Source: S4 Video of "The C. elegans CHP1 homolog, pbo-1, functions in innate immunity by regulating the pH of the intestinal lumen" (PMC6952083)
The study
The authors feed Caenorhabditis elegans a pH-sensitive dye, KR35, and film the acidity of the intestine in wild-type and mutant worms, on harmless or pathogenic bacteria. pbo-1 encodes a calcium-binding protein thought to regulate sodium/proton exchangers; pbo-4 encodes one of these exchangers, in the intestinal cell membrane.

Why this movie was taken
It is one of a set comparing genotypes on harmless E. coli OP50. It shows a freely moving pbo-1(sa7); pbo-4(ok583) double mutant after feeding on KR35. The dye fluoresces when acidic and is dark when not. Colour is a heat map of intensity: black lowest, through blue and green, to red highest. Single panel, stereomicroscope, acquired at 10 frames per second; clips were cut to about 30 s. No clock or scale bar is visible in the first and last frames, and the head end is not labelled there. The authors inserted a pause with an arrow, so some frames repeat.

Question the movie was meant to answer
How is acidity distributed along the intestine of this double mutant, and does it change over time?

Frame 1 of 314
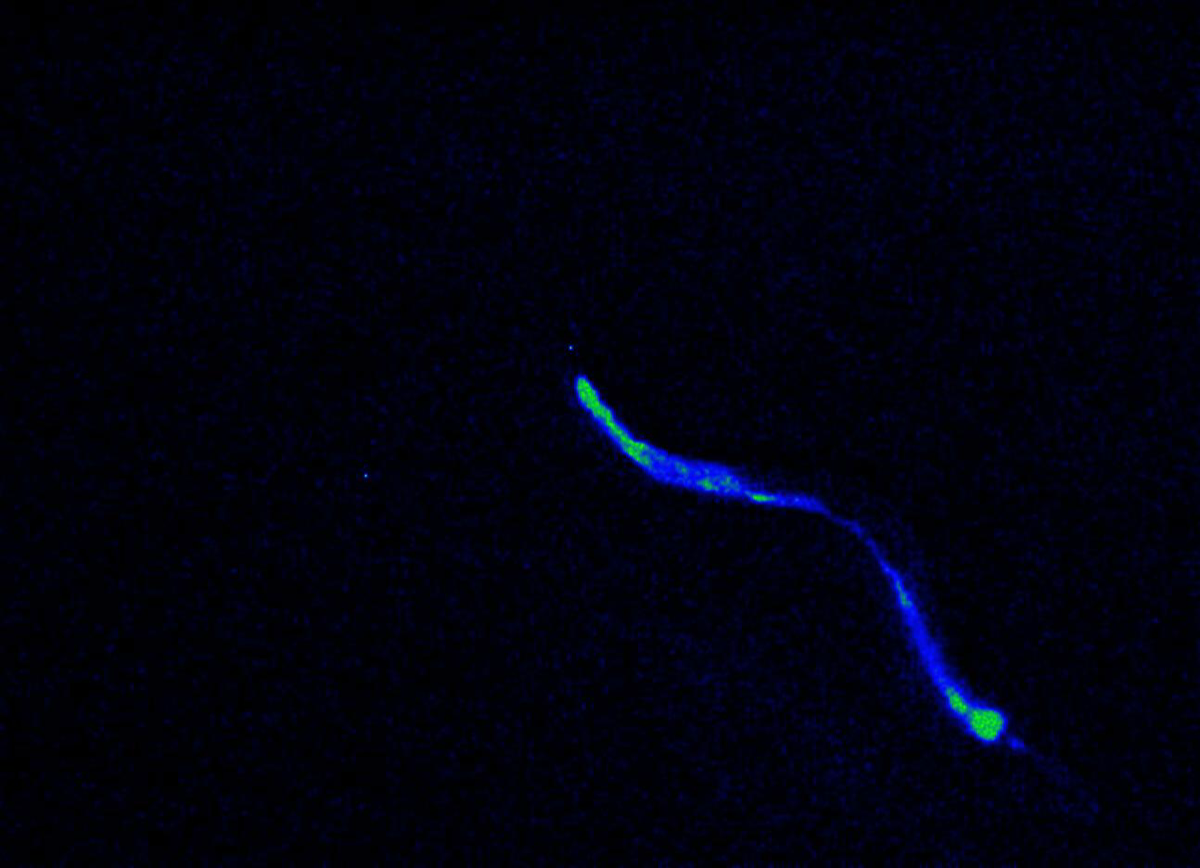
The intestine of this double mutant is acidic at both ends, with a weaker stretch between. KR35 is brightest in a long segment at one end and in a compact bulb at the other, while the middle narrows to a faint thread. Dye amount and lumen width also affect brightness, so the thread need not be alkaline.

The C. elegans intestine is a tube of 20 epithelial cells around one lumen, running from the pharynx to the rectum. V-ATPases at the apical membrane acidify the lumen, and the proton gradient helps drive nutrient uptake. In well-fed wild-type worms, calcium oscillates in these cells about every 45–50 s and sets the defecation rhythm. Posterior cells then release protons through basolateral PBO-4, triggering contraction of the overlying body muscle. Other work with KR35 shows luminal acidity, usually posterior, briefly shifting forward in each cycle.

Losing PBO-4 and the presumed exchanger regulator PBO-1 tests whether this pattern depends on proton exchange. A faint tapering extension lies beyond the bulb; it could be pharynx or tail, so I cannot yet assign the head. One frame cannot separate steady acidity from a passing wave, and a 30 s clip may miss a whole cycle.

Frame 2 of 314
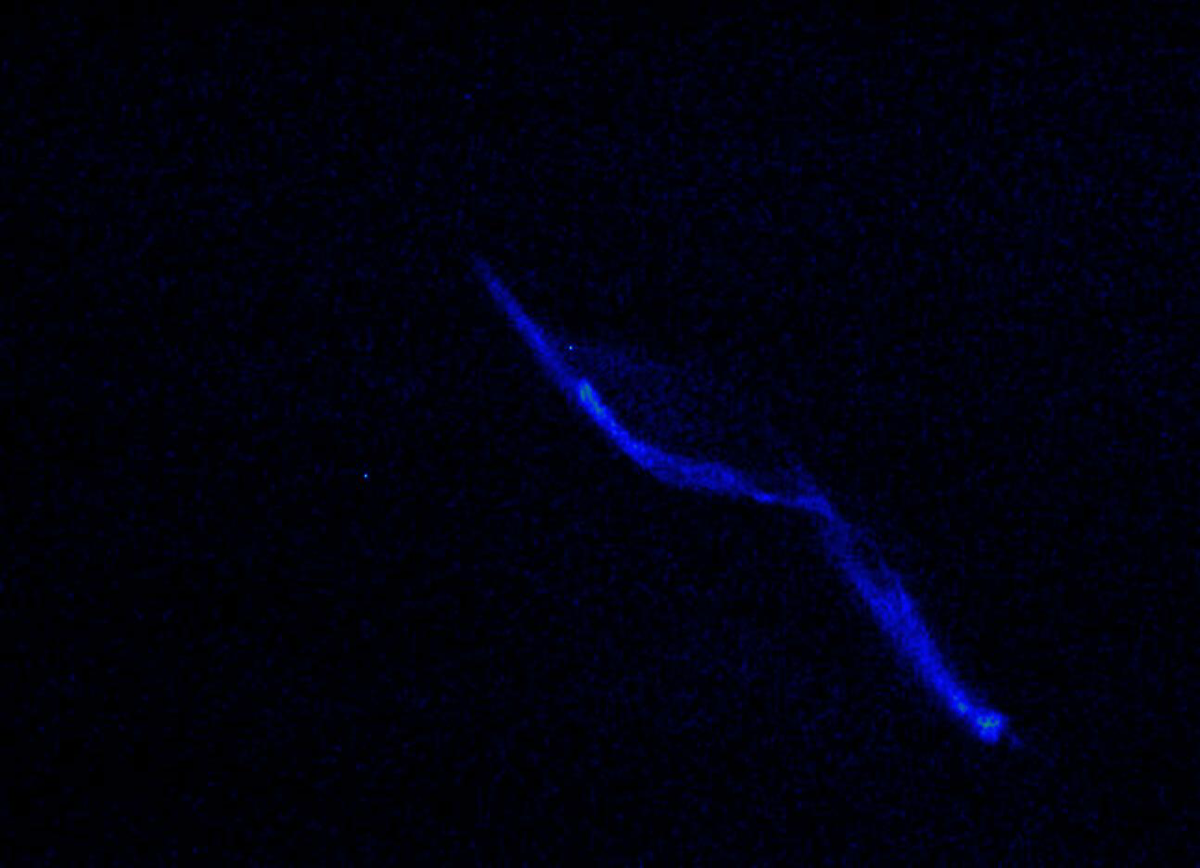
The worm has probably moved, and I see no trustworthy change in acidity. KR35 seems to weaken along the whole intestine at once, yet the bright segment and the terminal bulb keep their outlines exactly, while a second, fainter trace extends past the long-segment end and another bows beside the mid-body. This frame looks like two body postures blended, which would halve each one's signal and make the fading an artefact rather than alkalinization.

The extension reaches about a quarter of the visible intestine's length beyond its old end. That is too far for normal crawling in 0.1 s, so the second posture probably comes from a later moment or an edit. The bowed trace fits the alternating dorsal and ventral muscle contractions that drive crawling. Displacement toward the long-segment end hints that it leads, but worms also reverse, so the head remains unassigned.

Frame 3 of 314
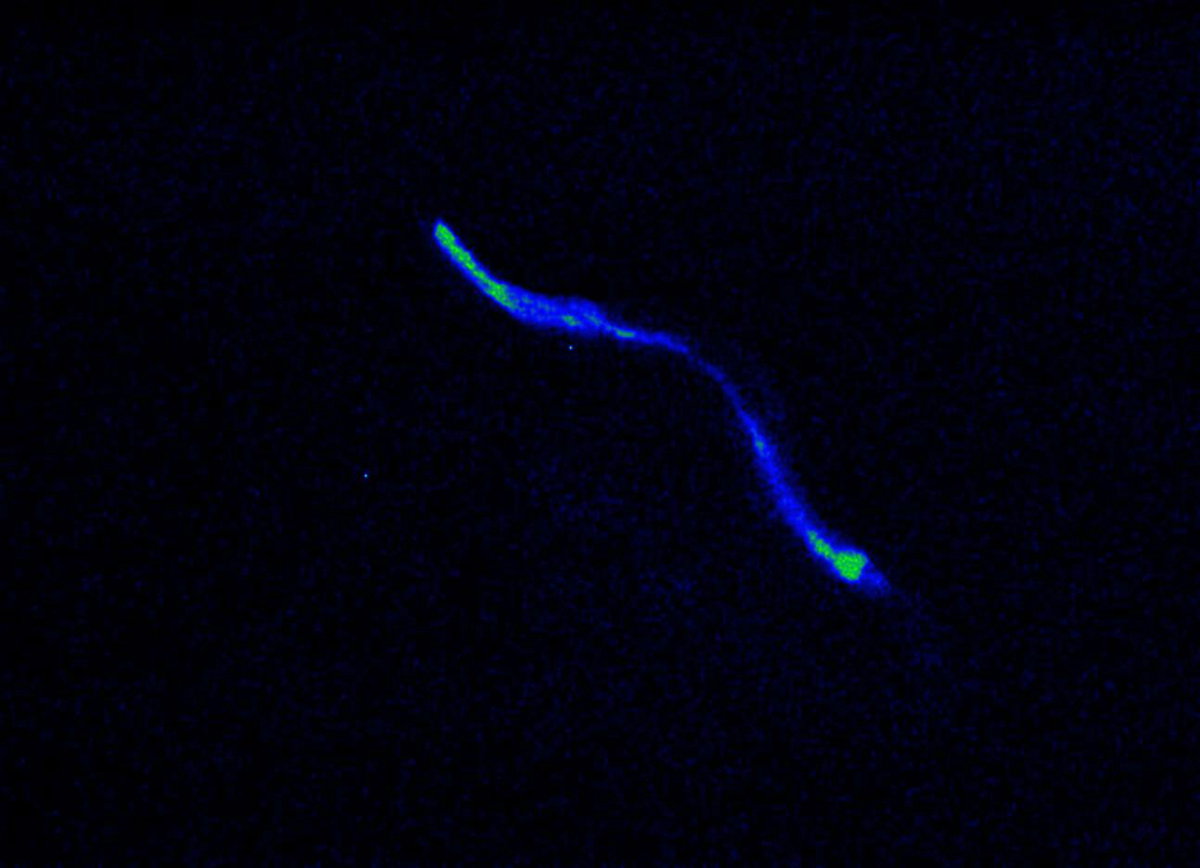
The double mutant keeps both ends of its intestine acidic while its body changes place. KR35 is bright again in the long segment and in the bulb, so the dimming in the previous frame was indeed an artefact of blending, not alkalinization.

The narrow middle has also stayed at the same place along the gut, which argues against a wave of acidity travelling over this interval. It probably marks a stretch where the lumen is narrow and holds little dye, though weaker acidity there is equally possible.

The whole intestine has shifted by about a third of its visible length with its S-shape nearly intact, and its middle lies off the path it occupied before. A crawling worm normally threads its body along its own track, so a moved stage or an edit may account for much of the jump. This weakens my hint that the long-segment end leads, and I still cannot assign the head.

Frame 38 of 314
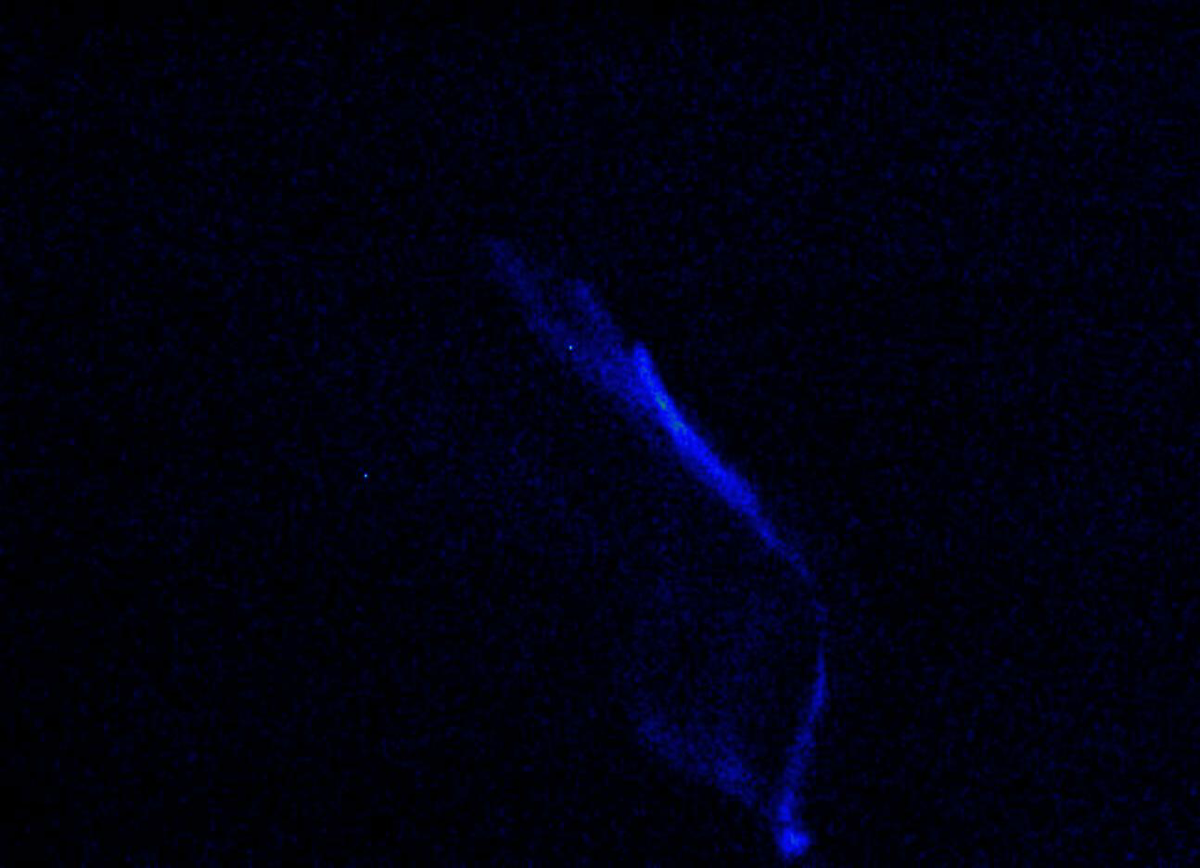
The double mutant reverses slightly, then crawls forward with the bulb end leading, and its intestine stays acidic at both ends throughout. Bends pass back along the body as the long segment follows, while the faint extension beyond the bulb swings from side to side, as a foraging head does. That extension is therefore probably the head with the pharynx, the bulb the most anterior intestine, and the long segment the posterior intestine. My earlier hint that the long-segment end leads was wrong.

Before the final blur, KR35 holds its pattern for about 3 s: a bright anterior bulb, a thin middle and a bright posterior segment. Small brightening near the posterior tip could reflect bending or lumen compression, so I see no travelling acid wave. The bulb means acidity already reaches the anterior gut, but 3 s is a small part of a wild-type cycle.

The general dimming now comes with smeared, multiple outlines, so it reflects rapid movement, probably of the stage, rather than alkalinization.

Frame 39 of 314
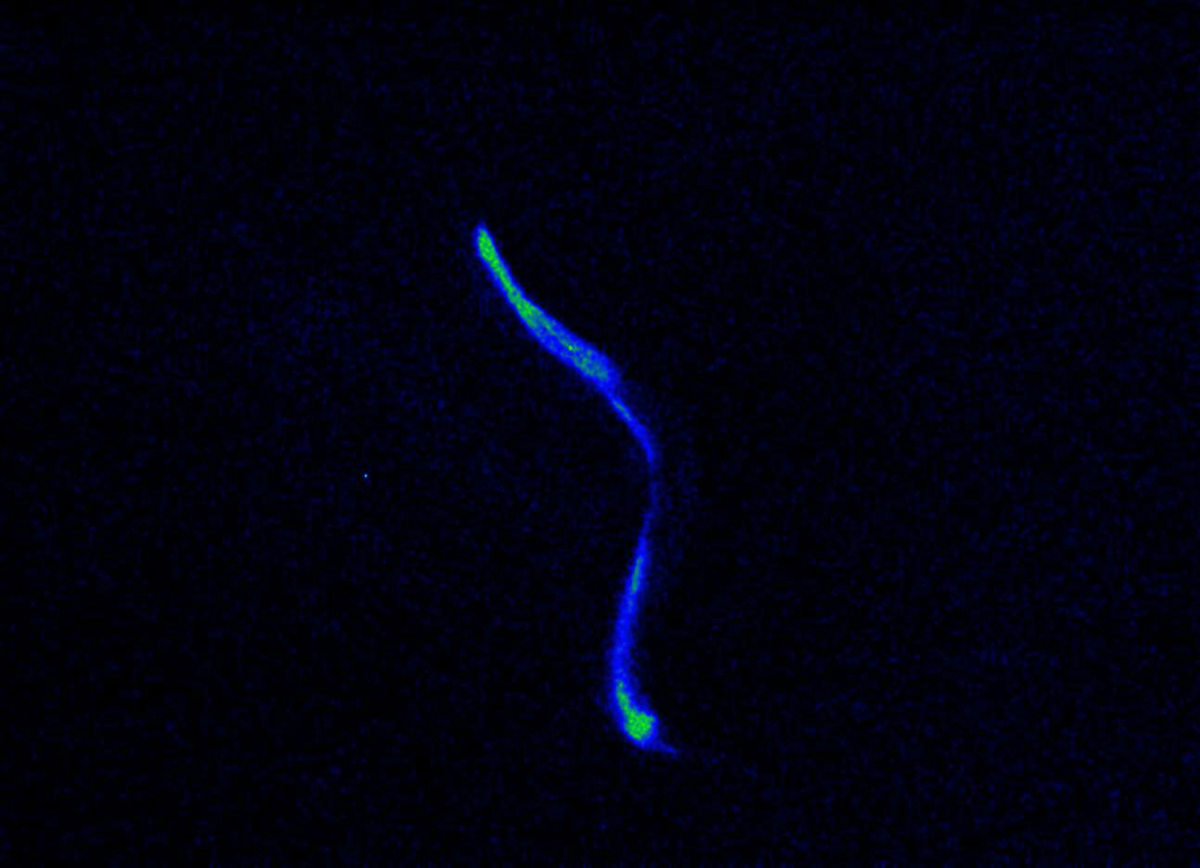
The double mutant's intestine has kept its acidity at both ends through the sudden displacement. KR35 is strong again in the anterior bulb and posterior segment within one frame (about 0.1 s), which confirms that the dimming was motion blur. Both ends moved by the same distance in the same direction with the body bends intact, so the stage moved rather than the worm crawling. The similar jump early in the movie was probably the same kind of recentring.

With the animal sharp, a thinner line of signal joins the two ends and fades most near mid-gut. The posterior segment narrows abruptly at its front edge, so a change in lumen width or dye content probably contributes to the weak middle, although weaker acidity there remains possible. Nothing indicates that acidity moved along the gut, and one frame is too short to test the slow cycle.

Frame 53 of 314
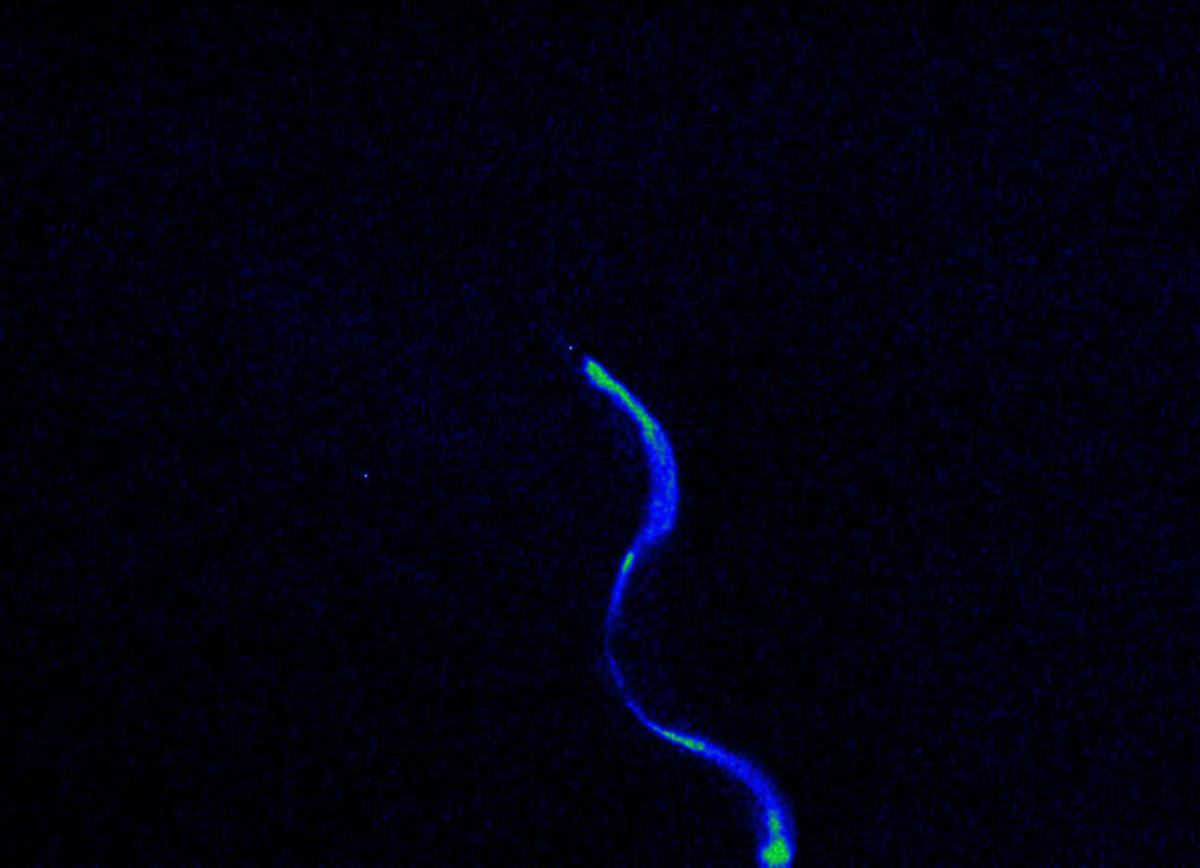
The double mutant crawls forward, and its intestine keeps acidity at both ends. The anterior bulb leads and the body bends stay nearly fixed on the substrate while the gut slides through them, as when dorsal and ventral muscle contractions pass from head to tail. The faint pharyngeal extension turns first and the anterior gut follows, which strengthens the head assignment. By the end the head has left the view and the bulb reaches its edge, so the bulb's signal can no longer be judged.

KR35 brightens over about 1.4 s in two small patches, one behind the bulb and one just ahead of the posterior segment, while the front half of that segment weakens. Both patches keep their positions along the gut, so no acid front is travelling. Bending probably squeezes or thins the dye-filled lumen, since the weakening comes as a bend occupies that stretch. A small local pH change or focus shift could also contribute.

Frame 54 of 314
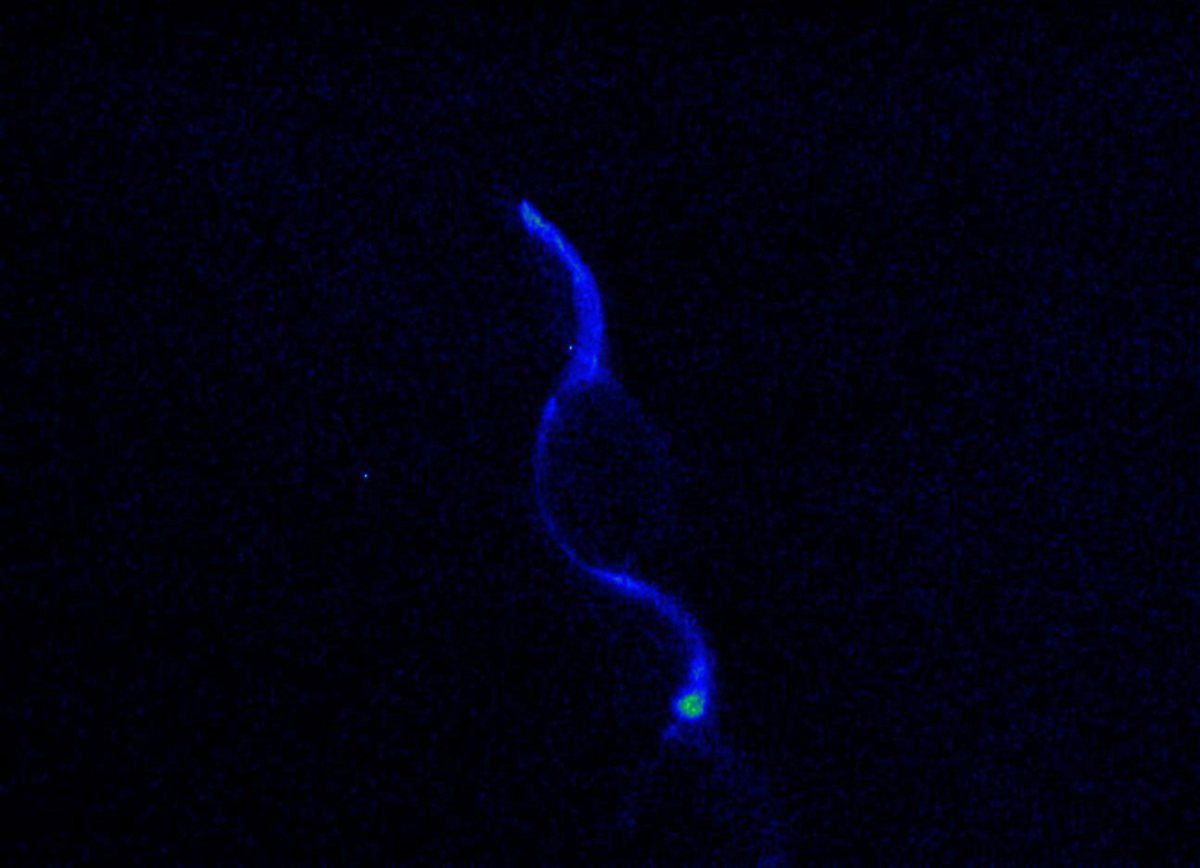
The double mutant's intestine almost certainly keeps its acidity at both ends, and this step shows the animal being recentred rather than a physiological change. The posterior tip, the patch ahead of the posterior segment and the anterior bulb all shift by nearly the same distance within about 0.1 s, with the body bends preserved, so the stage probably moved again. A faint ghost of the gut remains along its old path, which means this image mixes two positions and spreads the KR35 signal between them. The dimming of the posterior segment and of both small patches therefore cannot be read as alkalinization.

The move brings the anterior bulb fully back into view, and it stays the strongest signal even in this blurred image. Acid, dye-filled lumen thus persists in the most anterior gut about 5 s into the movie. A short, faint extension beyond the bulb fits the pharynx, as assigned earlier. Whether the two patches have lasted must wait for a sharp frame.

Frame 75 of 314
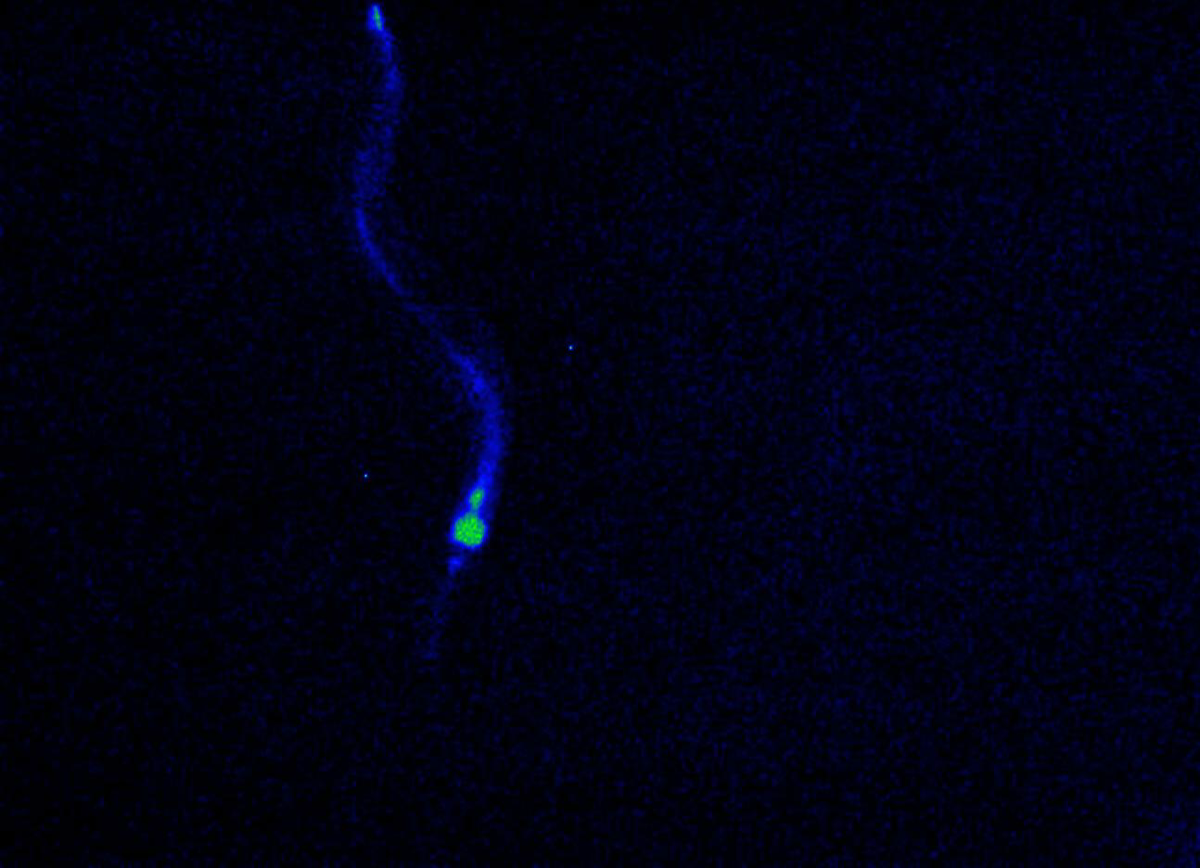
The double mutant crawls forward, then stops, and its posterior gut loses most of its acid signal while the front stays strongly acidic. KR35 fades along the posterior segment from its front edge toward the tip within about 1 s, while the tail is well inside the view. Neither edge illumination nor the later blur from moving the stage explains that. Afterward the segment is weak and diffuse and only its extreme tip is bright. A rise in local pH or a loss of dye from this stretch could do it; a focus shift is less likely, because the bulb and the small patch behind it stay bright and sharp. For about the last 0.9 s the bulb hardly moves while the pharyngeal extension swings sideways, as in foraging during a pause.

In wild type, the posterior lumen gives up its KR35 signal to the anterior gut about once every 50 s (PMC9374441), so this fade may be the mutant's version of that step. Yet the bulb neither grows nor shifts, and the bright streak at the rear of the anterior gut also fades, so I see no acid wave moving forward. The gut keeps its length to within about 5% when both ends are in view, so I see no posterior body contraction. That fits other work in which pbo-4 mutants lack it (PMC4657007).

